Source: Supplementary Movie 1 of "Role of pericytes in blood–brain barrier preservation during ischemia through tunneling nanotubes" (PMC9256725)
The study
The authors co-culture human brain pericytes, brain endothelial cells and astrocytes, and use live and confocal fluorescence microscopy to ask whether and how these cells exchange material, in normal conditions and after ischemia-like or other stress.

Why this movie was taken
It is part of the basic description of untreated pericyte-astrocyte co-cultures, filmed early after the cells were seeded together at low confluence. Before mixing, pericyte mitochondria were stained with MitoTracker Deep Red (red; uptake depends on mitochondrial membrane potential) and excess dye was washed out overnight. Astrocyte plasma membranes were stained separately with CellMask Orange (shown in blue). Neither dye is a genetic reporter. Single two-colour view, live time-lapse fluorescence on an inverted microscope with low-intensity light. No clock or scale bar is visible in the frames supplied; frame interval and scale are not stated. The file holds 1036 frames.

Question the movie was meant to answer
How do the red-labelled mitochondria behave over time, and where are they relative to the pericyte and the blue-labelled astrocytes?

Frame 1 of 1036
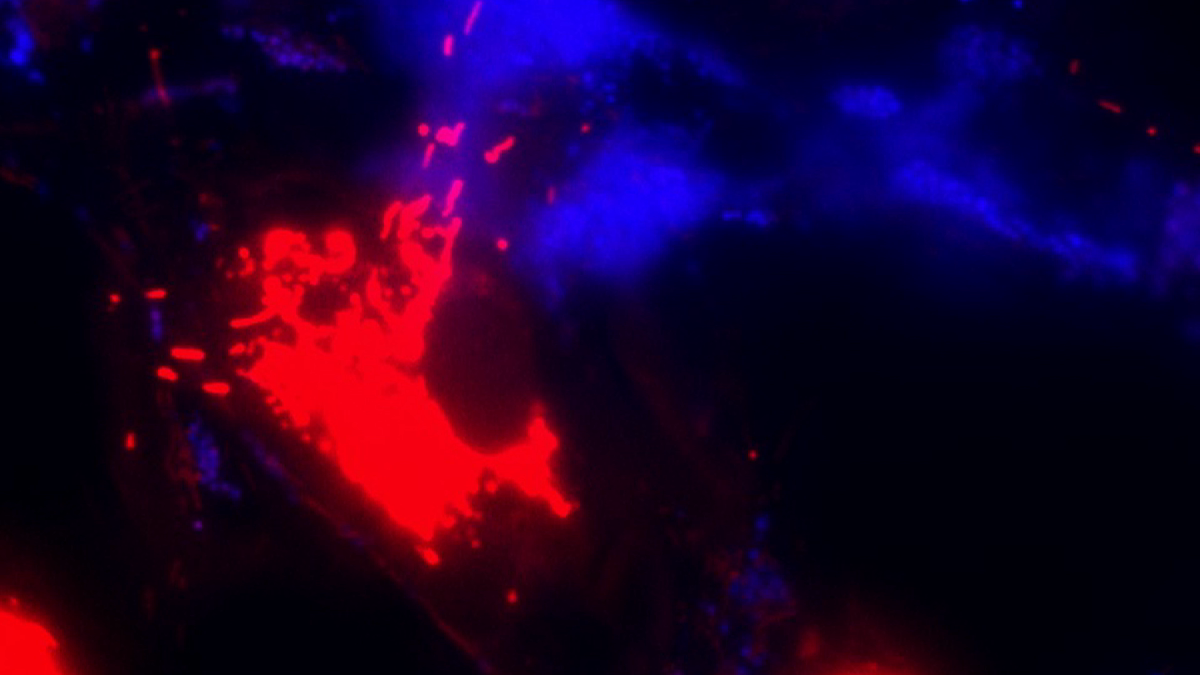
The pericyte at the centre holds most of its mitochondria packed against one side of its nucleus, the dim oval they wrap around, and sends a minority outward as separate short rods and dots. MitoTracker Deep Red built up in these organelles because they were polarized at loading, though its brightness now is not a live readout of potential, and the perinuclear mass is too saturated to resolve single mitochondria.

In cells generally, kinesin and dynein carry mitochondria along microtubules, while fission and fusion set their length. Pericytes and astrocytes are neighbours around brain capillaries, and this culture asks whether pericyte mitochondria stay home, travel along processes, or reach astrocytes.

Several rods already form a loose file leading from the perinuclear mass toward the nearest CellMask-labelled astrocyte and overlap its hazy, out-of-focus signal. They probably lie in a thin pericyte process whose membrane is unlabelled; overlap in this single view cannot tell beneath or above from inside. Other rods lie on the opposite side, so the spread is not only astrocyte-directed. A few labelled particles sit far away near other astrocyte membrane, where a neighbouring pericyte's process, earlier transfer or leaked dye are all possible. Granular CellMask patches suggest some membrane dye has been endocytosed. One still frame shows no movement yet.

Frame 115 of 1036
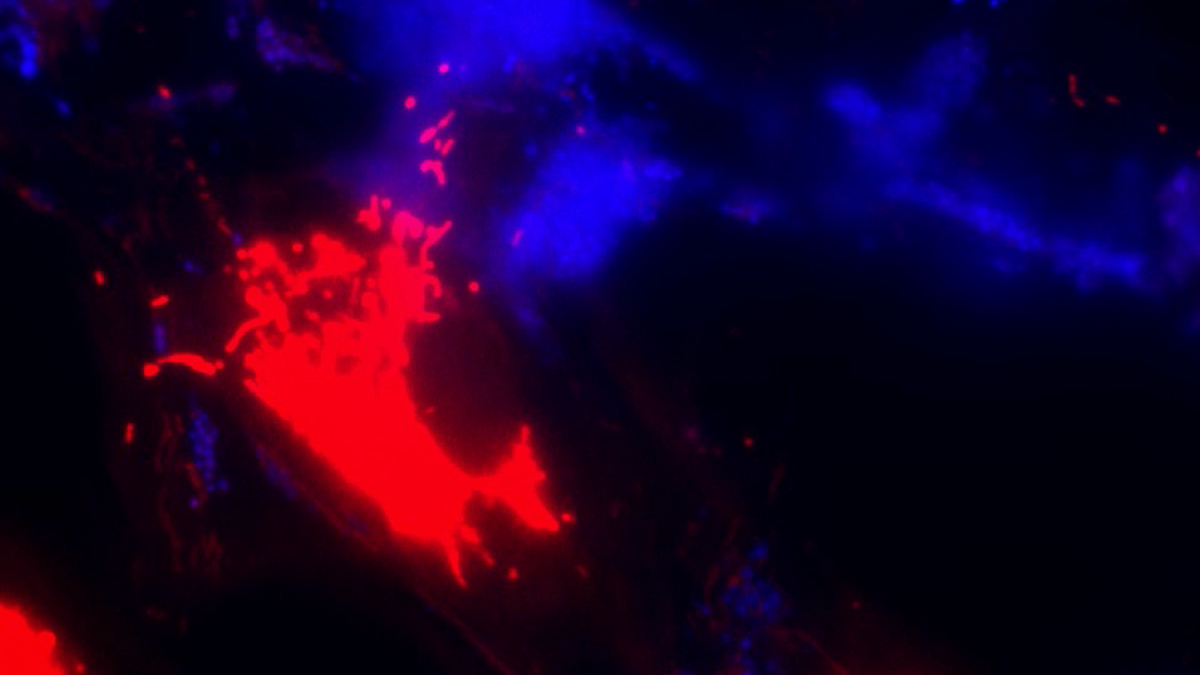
The pericyte keeps redistributing its mitochondria locally, while most stay packed beside the nucleus. In the file overlapping the nearest astrocyte's haze, rods slide, bend and shorten: they are straight and aligned early, then a kinked outer group separates from those near the soma. The outermost ones end slightly nearer the pericyte, so there is no net advance toward the astrocyte. Back-and-forth kinesin and dynein transport is the likely cause, although the nucleus and astrocyte body also shift slightly the same way, so part of this is cell or stage movement.

On the opposite side, separate rods come together into one long curved element, through fusion or simple end-to-end overlap. Mitochondria also push along the nuclear margin.

One faint short rod now overlaps the astrocyte's edge more, but the astrocyte has moved too, so this does not show entry. Dim wavy threads nearby may be weakly labelled mitochondria of another cell, which keeps dye leakage possible.

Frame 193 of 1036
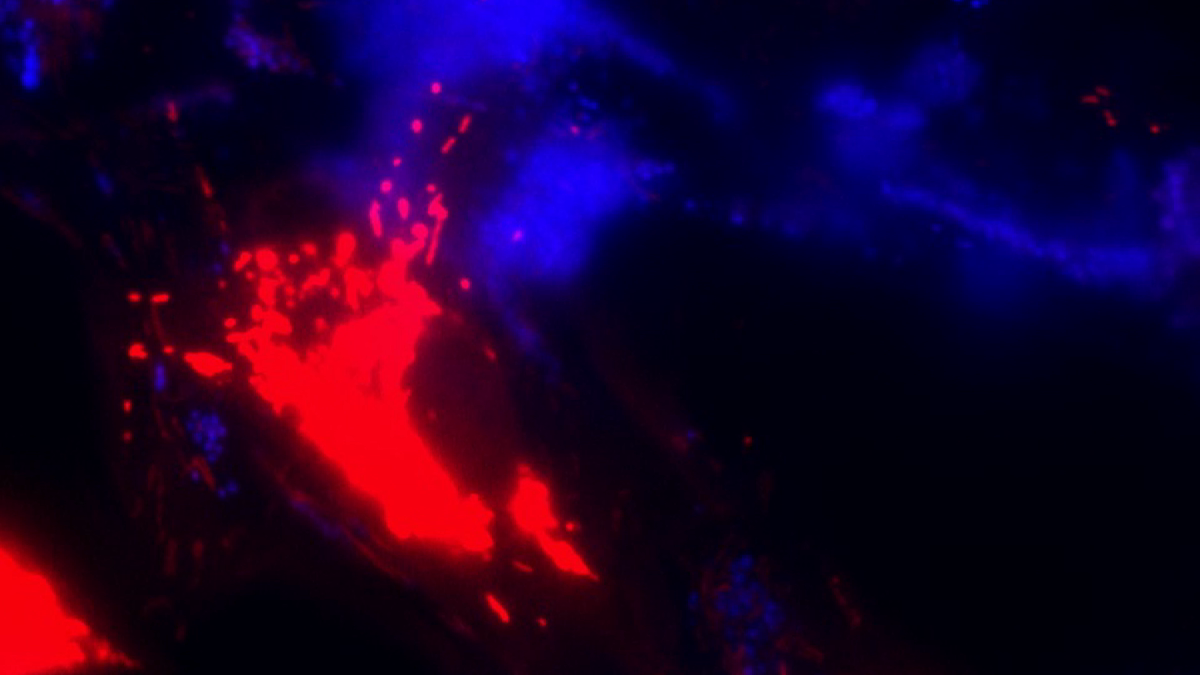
The pericyte's mitochondrial population is breaking into smaller units. The cluster at the far pole of the nucleus was joined to the perinuclear mass by a bridge, which thins and then parts, leaving a separate island; short rods also come away from the nearby tip of the main mass. The upper fringe and the file beneath the astrocyte haze loosen into short rods and round dots. Fission plus motor-driven sorting probably explains this, although swelling from illumination stress could also round them, and the dye does not report potential now. The long curved element on the opposite side soon separates into pieces, so end-to-end contact or brief fusion fits better than lasting fusion. Late in the interval one small mitochondrion leaves the astrocyte-facing edge and starts along the nucleus's free margin, probably on a microtubule.

The faint rod at the astrocyte's edge shortens to a dot and now lies deeper within the CellMask signal. It hardly moves; the astrocyte shifts over it, so overlap grows without demonstrating uptake. The outer file still makes no sustained advance. The neighbouring pericyte's mitochondrial mass extends further into view, through cell movement or spreading mitochondria, making it another possible source of scattered label.

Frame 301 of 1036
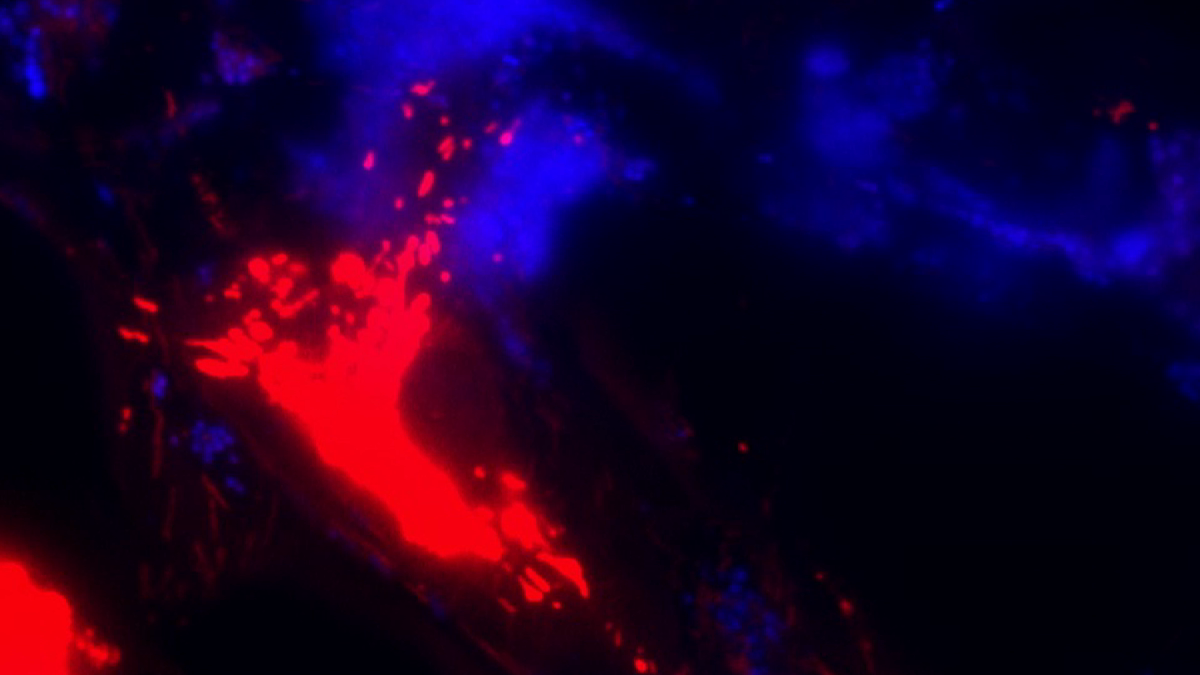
The pericyte is moving mitochondria in both directions rather than simply supplying the astrocyte. The small mitochondrion that had just left the astrocyte-facing side runs on along the free margin of the nucleus, almost stops near the far pole about a third of the way through the interval and then creeps until it lies beside the cluster there. Such a quick run followed by a pause suggests motor transport along microtubules. At that pole the island meets the main mass again, then loosens into rods and dots, and label appears farther out on that side. My earlier picture of steady fragmentation was too one-way: contacts re-form, and some dots opposite give way to rods, which argues against irreversible swelling everywhere.

In the astrocyte-facing file, the kinked group breaks up and a short rod, probably from it, moves outward to overlap the astrocyte's edge. The astrocyte also shifts toward it, so entry is unproven. The earlier dot within the CellMask signal now lies nearer the astrocyte's margin, giving no support for progressive uptake. Beside the distant astrocyte, several separate labelled rods draw together into one clump, still outside its membrane signal, so mitochondria of some cell are being gathered there too.

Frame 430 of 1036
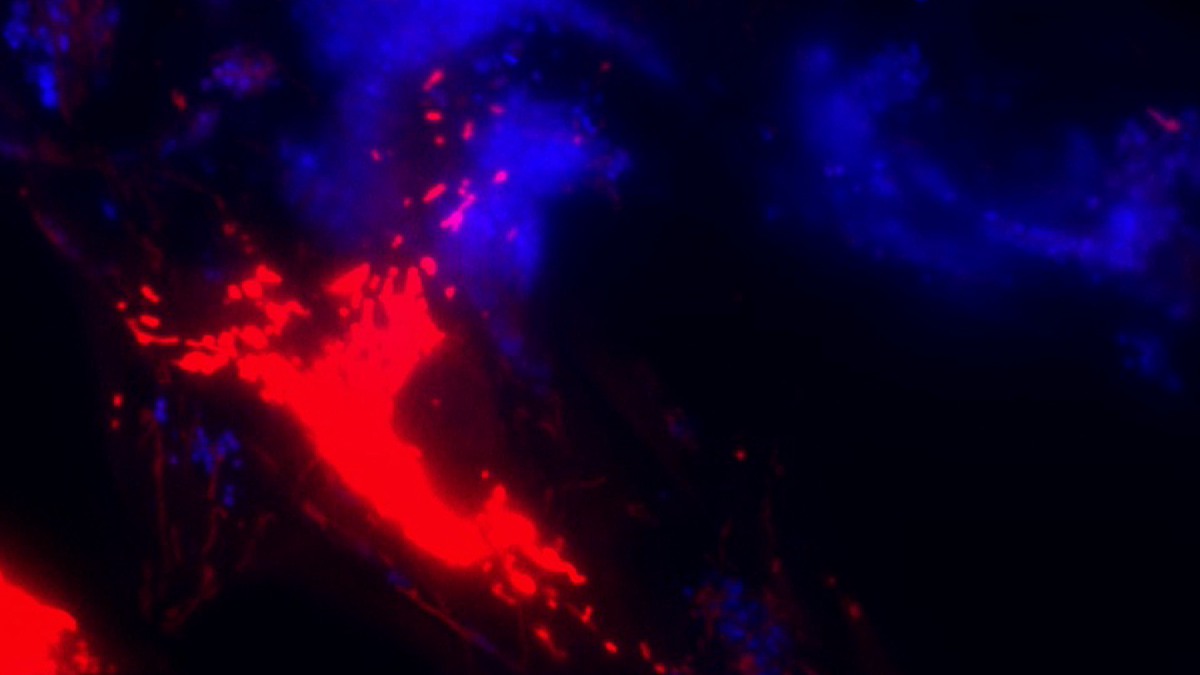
The pericyte keeps reshuffling its mitochondria around a stable perinuclear store. On the astrocyte-facing side, the rods linking that store to the outer file thin out, opening a clear gap. The detached group then gathers sideways against the astrocyte's margin, and several rods end as a branched, partly overlapping element. They probably moved as a group within an unlabelled pericyte process, by motor transport or because the process itself shifted. The branching could be fusion or simple crossing. The outermost mitochondria barely advance and the astrocyte also leans slightly toward them, so closer overlap still does not show entry.

On the opposite side, rods lengthen outward, bridge to the main mass, loosen into curved pieces and reconnect, supporting reversible remodelling. Small mitochondria also appear along the nucleus's free margin and near its far pole, perhaps shuttling.

Beside the distant astrocyte, the labelled clump becomes a short rod overlapping its membrane signal. That shape favours a mitochondrion over free dye, but its source is unknown. Next to the pericyte, long dim threads among CellMask granules become more numerous and sharper. They look like another cell's mitochondria carrying weak label: in astrocyte-neuron cultures MitoTracker Deep Red passes between cells without mitochondria (PMC13030966), though better focus could also reveal them.

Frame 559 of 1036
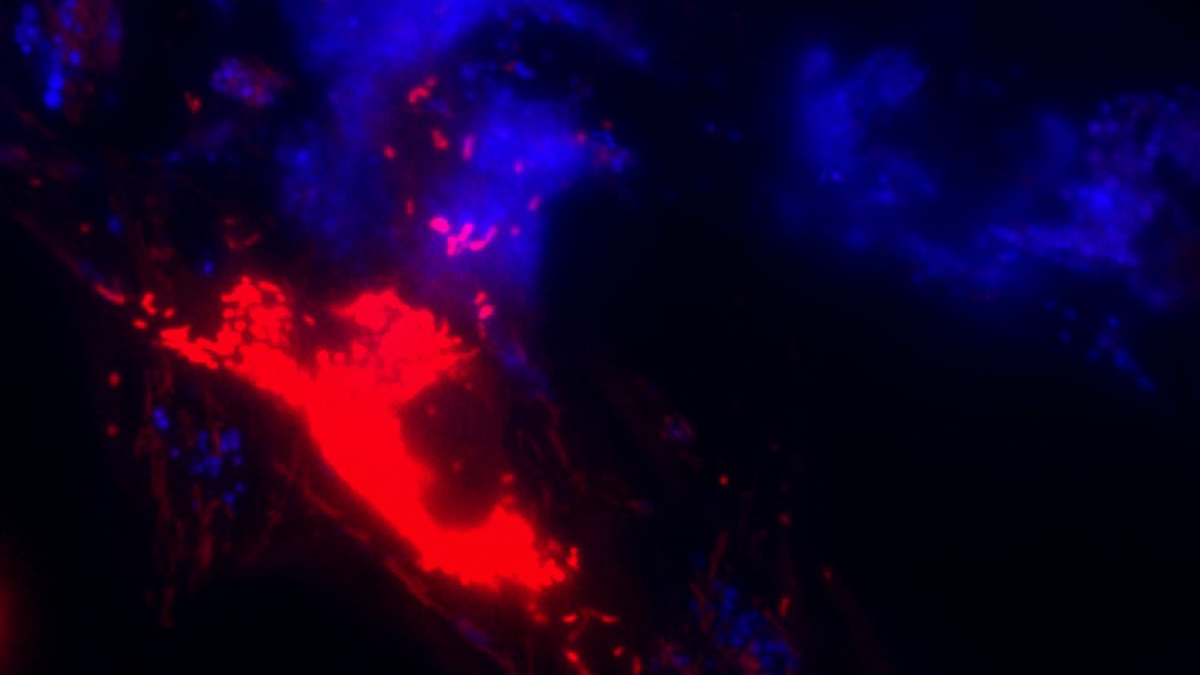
The pericyte now gathers mitochondria back toward its nucleus more than it sends them out. At the far pole, the island and its trailing rods merge into a compact mass curving around the nucleus. On the astrocyte-facing side, finger-like rods give way to a broad granular cap, while the gap to the outer group persists. Net dynein-driven return could explain this, though the nucleus and soma also shift away from the astrocyte and may be changing shape.

The outer group elongates, then bunches into a curved cluster, still overlapping the astrocyte's margin and ending slightly nearer the soma. This again does not show uptake.

On the opposite side, a thin element briefly reaches outward, draws back and separates, while many neighbours become shorter and rounder; fission or light stress could contribute. The neighbouring pericyte's bright mass withdraws from view. The rod by the distant astrocyte moves toward the field's edge and is lost, so stable residence there is unproven. Dim threads among CellMask granules persist and bend, as expected of weakly labelled mitochondria.

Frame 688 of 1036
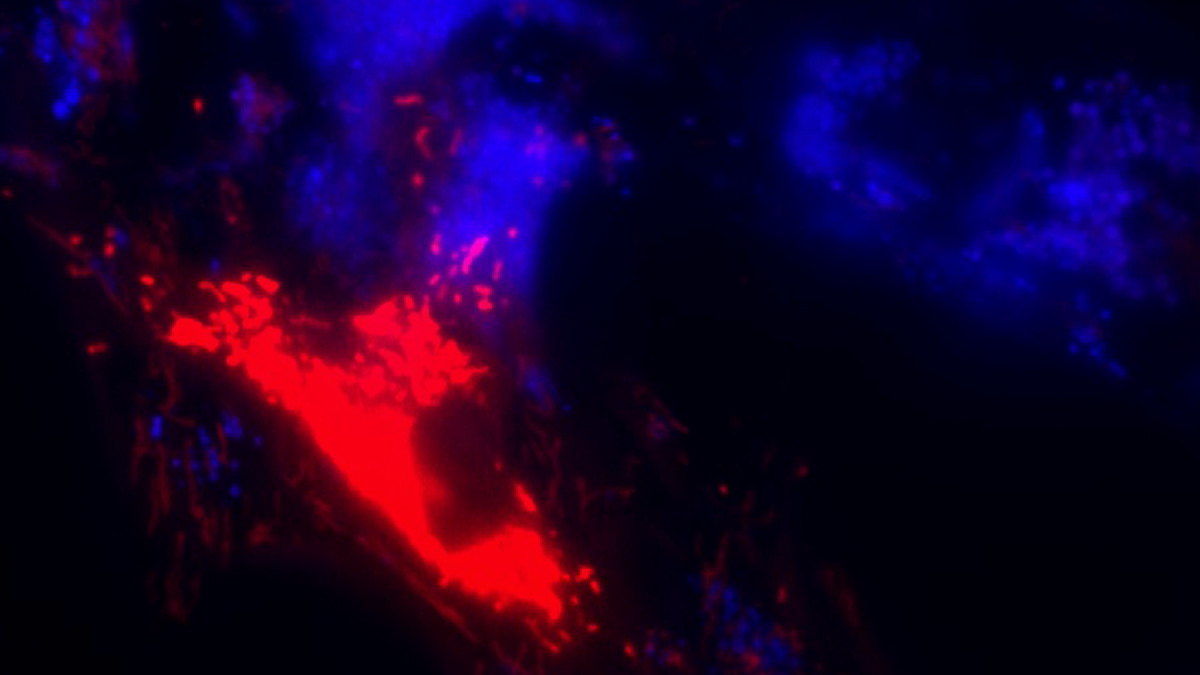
The pericyte reverses part of its earlier gathering: the perinuclear store stays put, but its edges loosen again. The granular cap facing the astrocyte opens into curved rods with gaps between them. At the far pole the compact mass extends outward and frays into dots, while a short rod appears along the nucleus's free margin. The inward gathering I described was therefore at least partly temporary, probably reflecting a shifting balance of motor transport and fission-fusion. MitoTracker signal in the pericyte is also fading slowly while CellMask holds steady, so weaker glare may uncover some of these gaps. The nucleus also becomes more angular as the mass beside it straightens, so changes in cell shape may carry some mitochondria.

The outer group first spreads into a branched cluster, then separates into short rods and dots, some lying nearer the soma. Fission or the parting of crossed rods could explain this. Farther along that file, mitochondria lengthen or curl without a clear net advance, and overlap with the astrocyte still cannot show entry. On the opposite side, several labelled dots lie farther out along what is probably a thin process, so outward redistribution is not selective for the astrocyte.

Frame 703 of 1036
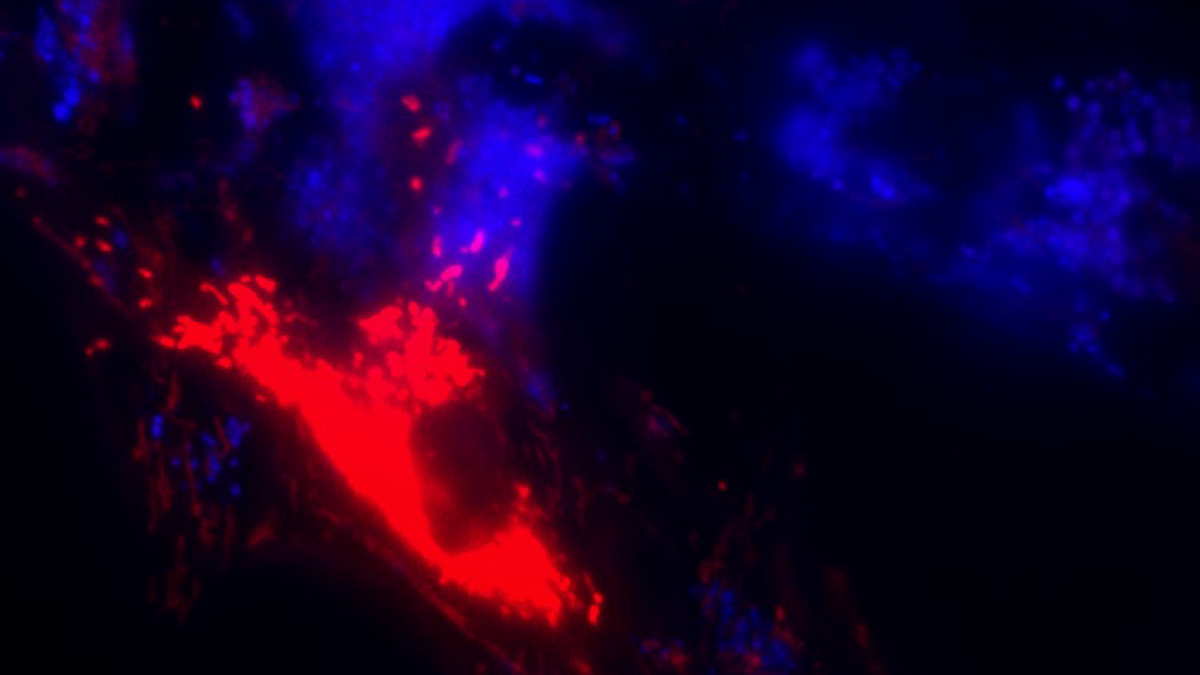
Over this short interval the pericyte's perinuclear store holds still while mitochondria at its edges change shape and contacts, so the remodelling is local and quick. The outer group shows both directions at once beside the astrocyte's margin: one long slanted element parts into an outer and an inner piece, while a neighbouring rod and small dots meet end to end and become one elongated rod. This resembles fission beside fusion, though parting or touching of separate mitochondria, or dots tilting into view, would look the same. The joining again argues against irreversible fragmentation there. Farther along the file, a short rod and a curved one become rounder almost in place, so remodelling occurs without transport and the file does not advance into the astrocyte.

At the far pole, the main mass extends along the nucleus's free margin to meet the short rod, while some trailing dots draw in or lengthen. On the opposite side, its blunt tip opens into finger-like rods. The nucleus keeps the notched, angular outline it took on earlier, with the mitochondrial mass fitted around it, so that shape is not a momentary flicker.

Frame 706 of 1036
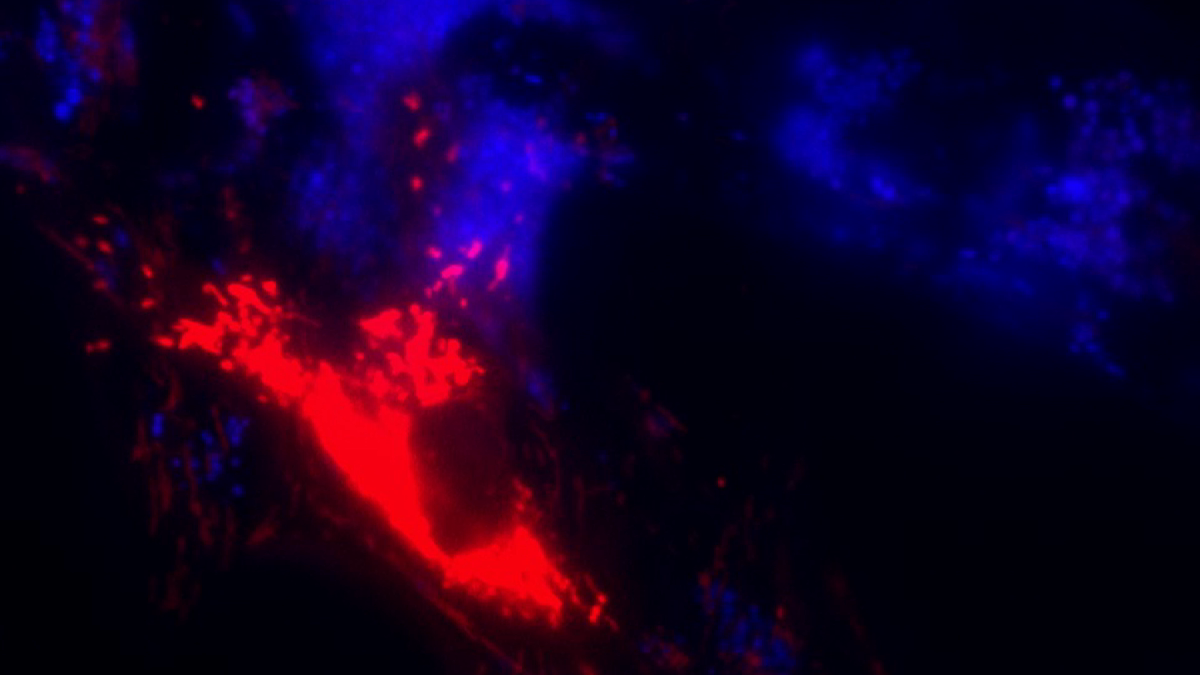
The pericyte keeps its main mitochondrial store beside the nucleus, and the clearest changes are small ones in the outer group at the astrocyte's margin. One upright rod there becomes a more compact element, another loses contact with the small piece at its inner end, and a third gains a short, thick body with a thin tail. Fission, tilting or brief contacts parting could each explain this. The elongated rods themselves are still recognizable in nearly the same places, and none advances into the astrocyte, so the group is being trimmed rather than dispersed.

Gaps also appear in the astrocyte-facing cap, and the neck joining the opposite arm to the main mass narrows. Both dyes dim by a little over a tenth in the same step, so reduced illumination or a focus change probably reveals some of these gaps; this is not evidence of sudden fragmentation or lost membrane potential. At the far pole, the trailing dots rearrange into a short file that reaches slightly outward, consistent with continued local shuffling.

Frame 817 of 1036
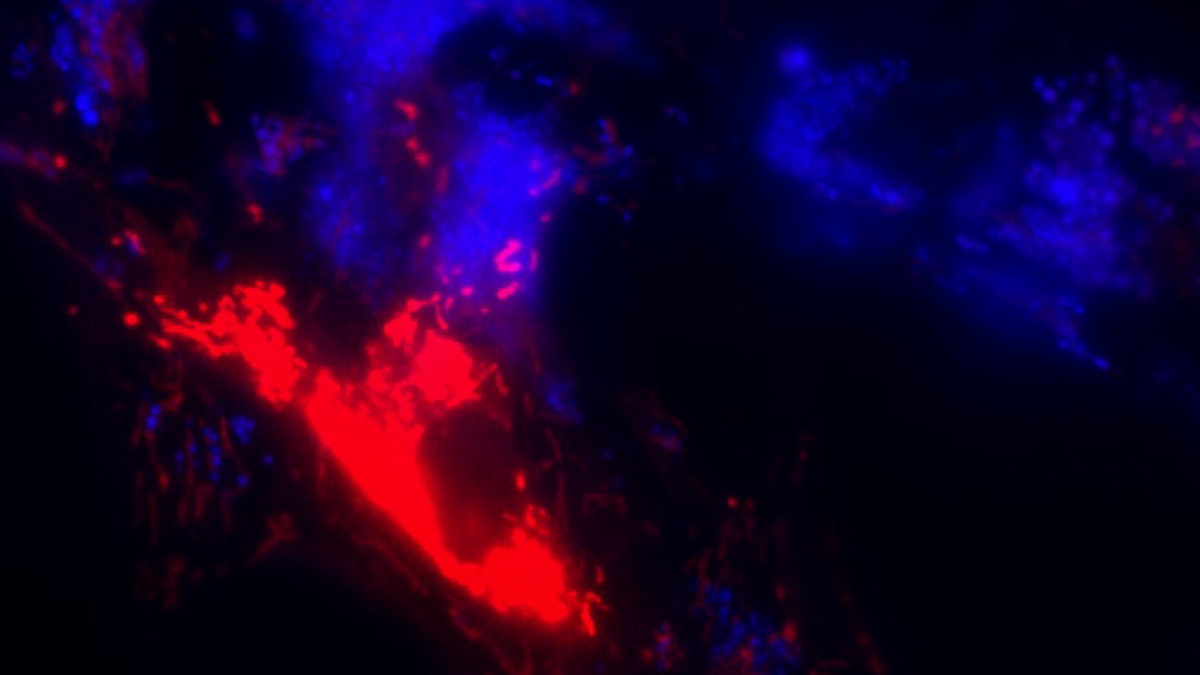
The pericyte shuttles a mitochondrion along its nucleus and back again. A short rod leaves the far-pole side, parks midway along the nucleus's free margin, advances until it almost touches the astrocyte-facing cap, then turns round, travels back past its starting place and parks near the far-pole mass. Reversing on one path fits a microtubule-bound organelle switching between kinesin and dynein; the TRAK adaptors can carry both motors (PMC10011603). It shows that a run toward the astrocyte-facing side need not end in delivery.

On that side, the cap's separate rods appear to pack into a dense clump beside the nucleus, with a few thin rods left protruding; stacking and glare exaggerate its solidity. The mass at the far pole thickens too. On the opposite side, the neck to the arm narrows into a near gap.

In the outer group, compact pieces give way to one longer rod, which then curls into a hook and an S-like shape. Fusion or end-to-end contact could have lengthened it, and the curling suggests a flexible mitochondrion. The group shifts sideways along the astrocyte's margin rather than deeper. Near the distant astrocyte, a granular labelled cluster comes into view at the field's edge; its cell of origin is unknown, and it may be the label that left there earlier.

